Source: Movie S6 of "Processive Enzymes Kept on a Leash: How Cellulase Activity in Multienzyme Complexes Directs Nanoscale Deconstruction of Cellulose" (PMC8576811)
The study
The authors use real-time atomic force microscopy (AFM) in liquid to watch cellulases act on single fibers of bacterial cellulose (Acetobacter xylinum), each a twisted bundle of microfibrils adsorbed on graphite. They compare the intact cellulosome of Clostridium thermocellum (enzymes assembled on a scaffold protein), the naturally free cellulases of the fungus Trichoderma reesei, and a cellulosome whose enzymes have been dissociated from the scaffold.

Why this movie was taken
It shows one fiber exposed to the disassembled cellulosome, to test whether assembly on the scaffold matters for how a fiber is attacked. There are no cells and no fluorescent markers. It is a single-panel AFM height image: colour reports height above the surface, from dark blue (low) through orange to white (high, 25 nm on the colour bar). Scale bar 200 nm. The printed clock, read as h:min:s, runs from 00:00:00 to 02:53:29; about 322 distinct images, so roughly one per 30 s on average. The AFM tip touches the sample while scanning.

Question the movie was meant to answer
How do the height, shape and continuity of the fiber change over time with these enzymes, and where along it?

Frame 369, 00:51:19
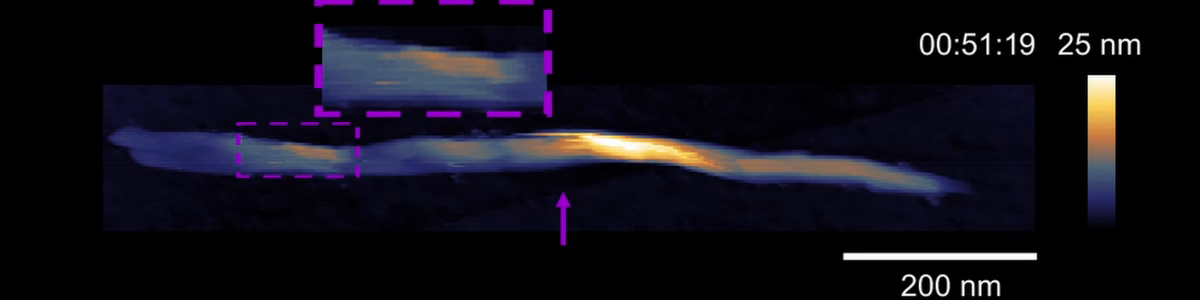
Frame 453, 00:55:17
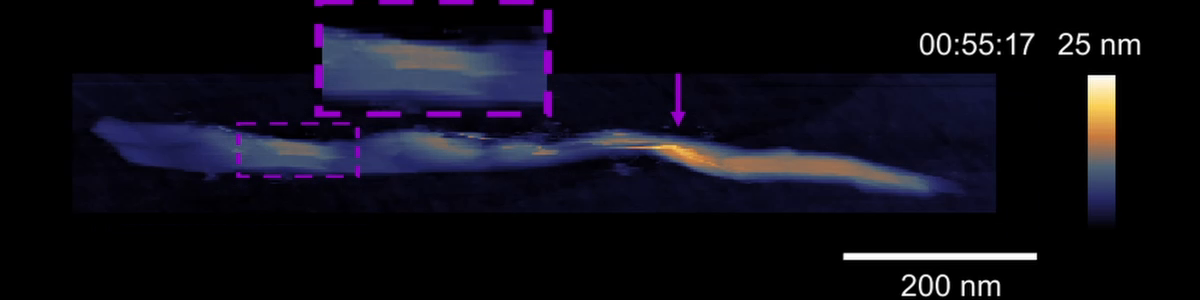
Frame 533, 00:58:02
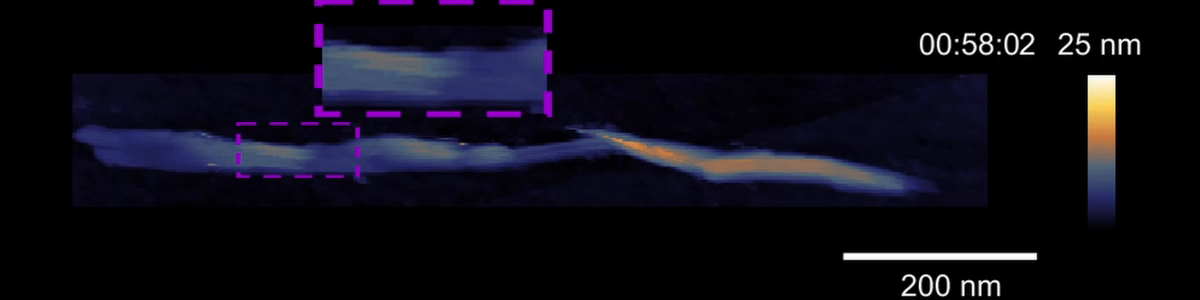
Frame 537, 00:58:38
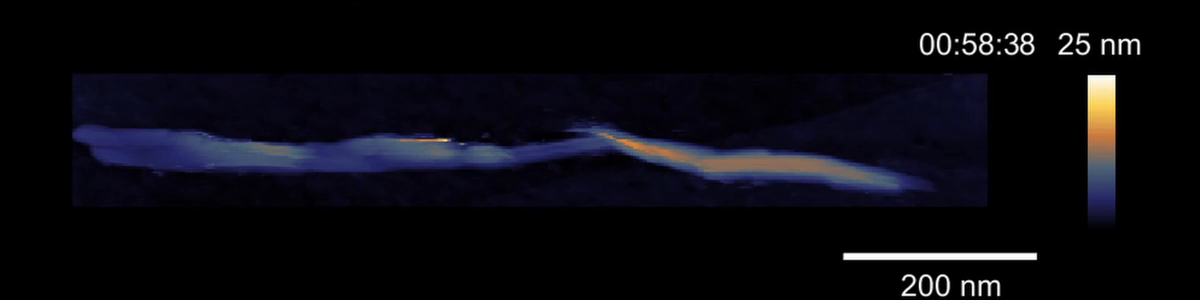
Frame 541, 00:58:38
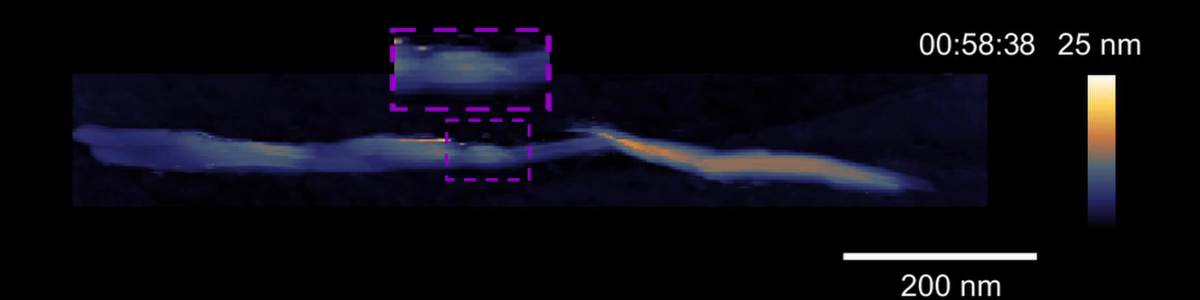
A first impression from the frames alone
Visible particle crowding and erosion rate run in opposite directions. Seen: the fastest loss (about 00:49 to 01:00) happens with few discrete particles on the fiber. Between 01:03:03 and 01:13:03 rounded clusters begin to line the flanks and many then stay, while most stretches erode slowly for the next 100 minutes. The taller segment's retreat before 01:15 is the main exception. Inference: active enzymes may be too mobile or small to resolve, and the visible clusters may be stalled, aggregated or even reassembled cellulosome parts that block access. Substrate exhaustion to a resistant core would also slow erosion without any inhibition, and a change in the tip over the sparsely sampled ten minutes could make clusters easier to see.

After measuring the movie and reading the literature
Particle clusters probably do not slow fiber erosion
On this one cellulose fiber, enzyme-sized particles gather as erosion slows, but the link comes mainly from some fifteen minutes when a loosened strand was torn away, and no test shows that the particles slow the loss.

No movie here includes the test that would settle this: washing clusters off, adding fresh enzyme, or labelling them. What follows is correlation on one fiber.

The first reader saw particles crowd the fiber as erosion slowed, and wondered whether they block the surface. The particles are real. They cover about 2-3% of the strip beside the fiber in the first 40 minutes, fall to 0.15% around minute 53, and return to 4-8% after minute 74. They are similar in size early and late and many linger: 43% of their pixels are still occupied after ten minutes, against 1% by chance.

The inverse relation is largely made by one episode. Of the loss in the middle and right segments, 46% falls in minutes 48-62, and the acceleration in volume loss is confined to one of three segments. Streaks and displaced strand pieces appear there, and the authors say an unstable top fiber was torn away. Two fibers scanned without enzyme stayed unchanged, so enzymes probably loosened the strand; removal by the tip is inferred. Leaving out minutes 45-65, the correlation goes from -0.31 to -0.04, and none of three segments shows a significant negative relation, by volume or core height.

Other results also speak against blocking. The middle segment slows about tenfold while staying nearly free of particles. The right segment's core thins fastest just as particles arrive beside it, and its crowded late rate equals its sparse early one. The most and least crowded thirds of the fiber lose the same height. In Movie S5, the one other movie measured, the fiber thins under dense particles. The group later found disassembled subunits bind reversibly, unlike intact cellulosomes.

Some results go the other way. After minute 65, left and right lean negative: left about -0.4 (p 0.07-0.12 by volume), right -0.19 or -0.49 depending on bin width. The left's apparent volume gain at 69-80 minutes shows that deposits are counted as fiber, which biases this test; measured at the core, the leanings remain but are not significant. Column partial correlations are weakly negative, strongest when loss comes first. A modest late crowding effect is therefore not excluded, alongside shrinking substrate or a resistant core.

Why the particles vanish during the tear is untested. The paper plots the rate change and shows the clusters without comment. Its volume measure sums every pixel, so its late plateau probably includes background: my all-pixel sum ends near 42%, the fiber region near 20%.

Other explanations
Clusters block access (about 13%). For: clusters persist; the right slows from about 1,400 to 231 nm3/min; late negative leanings in 2 of 3 segments; column test given height -0.14 at the same time (shifted null -0.11 to 0.19) and -0.23 when loss precedes particles (null -0.15 to 0.23); at the causal lag -0.06, just below its null (-0.05 to 0.19), and -0.03 one window later, inside its null. Against: the middle slows without crowding; the right's fastest core loss occurs during crowding; S5 thins under dense coverage; disassembled subunits adsorb fully reversibly in bulk. The -0.58 between occupancy and fractional loss is confounded by starting height (5.9 against 9.6 nm).

Reassembled cellulosome parts (about 2%). Against: particles are of similar size early and late (median 10-13 nm across, 3.2-3.6 nm high), and the gel shows the scaffold protein lacking. Identity untested.

Shrinking substrate or resistant core as a contributor to the genuine late slowing (about 45%). For: the sparse middle slows too; the group reports stiffer cores exposed by fungal cellulases. Stiffness not measured here.

Tip or display change as the main reason clusters reappear (about 15%). For: scan intervals vary, and the printed layout shifts between frames 628 and 631. Against: similar-sized particles at 0-43 min; the rise starts before the shift.

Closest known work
PMC13010264 (opened, passages read; same group, 2026) is nearest. Same: slowing of bacterial cellulose conversion, and whether bound enzyme stalls it. Differs: trapping is assigned to the intact cellulosome; the disassembled cellulosome adsorbs fully reversibly, and fungal cellulases slow through stiffer cores. PMC8576811 (source, opened) plots the rate. Left as new: only a count of visible particles against loss on one fiber, with no demonstrated effect. PMC4828794, PMC3214134 and PMC4784381: search openings only, not opened.

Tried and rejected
Column-by-column occupancy against height loss with a shifted null. Temporal correlations with and without the tear, then per segment by volume and by core height to limit deposits counted as fiber. Isolated particle size as a sign of aggregation or tip change. Thresholds and strip widths. Graphite row noise was uninformative (all zero because heights are quantised); the curvature-based scar measure tracked fiber steepness; neither is used. The apparent volume rise at 26-35 min comes at least partly from inset boxes masking low pixels and is not interpreted.

